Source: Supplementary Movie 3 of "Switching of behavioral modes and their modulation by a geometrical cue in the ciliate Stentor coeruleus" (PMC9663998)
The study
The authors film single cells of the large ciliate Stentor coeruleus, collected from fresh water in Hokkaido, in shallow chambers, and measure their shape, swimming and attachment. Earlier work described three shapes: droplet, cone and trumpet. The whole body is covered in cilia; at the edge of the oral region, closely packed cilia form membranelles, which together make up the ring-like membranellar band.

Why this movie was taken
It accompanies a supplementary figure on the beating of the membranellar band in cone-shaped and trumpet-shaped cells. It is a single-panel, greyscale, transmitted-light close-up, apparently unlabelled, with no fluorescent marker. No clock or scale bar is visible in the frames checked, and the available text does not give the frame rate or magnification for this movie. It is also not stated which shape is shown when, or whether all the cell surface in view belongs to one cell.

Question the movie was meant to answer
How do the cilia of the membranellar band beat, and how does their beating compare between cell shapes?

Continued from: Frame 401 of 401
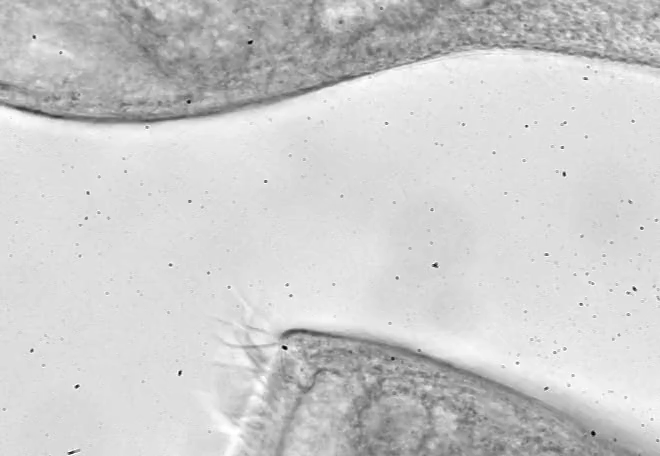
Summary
Stentor drives water with dynein-powered cilia, short somatic cilia over the body and long membranelles at the oral rim. What I took as possibly one cell at frame 1 is best read as two. The upper cell glides past its neighbour throughout, led by its oral end and parallel to the neighbour's flank at first. It gains about a third in speed and turns a few degrees away, with no visible contraction. Cilia are the likely thrust, though chamber flow is not excluded. Its membranelles beat in view until about frames 309–340.

The lower cell backs away mainly early (frames 1–112), by about two-thirds of a membranelle length, then nearly stops, so it is probably held. As the upper tuft passes, the lower flank dents locally, deepest near frame 86, and recovers by about frames 131–151. Its corner membranelles keep cycling through straight spikes, an upright fan, a crossed tuft and slim curved plates. Straight spikes recur near frames 112, 171 and 228, and fans near 245, 309 and 370. The fans meet in projection near frames 180–196 without recoil.

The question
The movie answers the first part. Membranelles beat in a metachronal wave. On the lower cell each plate's cycle takes 58–62 frames, its extended sweep toward the flank takes about a quarter of that, and successive plates follow about 12 frames apart. The crest runs from the flank-side corner along the rim, opposite to the extended sweep in projection, with crests about one membranelle length apart. The upper cell shows the same relay of plates sweeping toward its flank. Without a frame rate this gives no frequency; if the lower cell beats at the 16–21 Hz measured elsewhere (PMC7017328), recording was near 1,000 frames per second.

The comparison is only partly answered. The upper, travelling cell's pattern repeats about every 80–90 frames (near frames 25, 108, 196 and 281), so its cycle appears about 40% longer than the stationary cell's. Turning or rolling of the upper band could stretch this. Neither whole shape is visible or labelled, so the difference cannot be assigned to cone or trumpet.

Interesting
First, the two bands run at different rates in the same field. The difference could reflect shape, attachment or individual variation, or partly rolling. That the apparent cycles differ is fairly certain, the cause is a guess. Filming one cell through a shape change at a known frame rate, with single membranelle bases followed, would test it.

Second, the lower flank dents beneath the passing tuft and recovers, and the cell backs away meanwhile. Flow from the upper membranelles or contact with their tips may press on a soft cortex of a flexibly held body. The dent is certain, its cause is not. Tracer beads, focal stacks and a view of the holdfast would separate these.

Third, neither this dent nor the overlap of the fans triggers contraction. The push may fall below the contraction threshold, or contact may never occur. Calibrated touches with a microprobe would test this.

Fourth, the upper cell advances about two and a half membranelle lengths per cycle of its own and speeds up as it clears its neighbour. Less drag beside the other body might explain this, with low confidence because flow may contribute. Comparing isolated cells with passing pairs would test it.

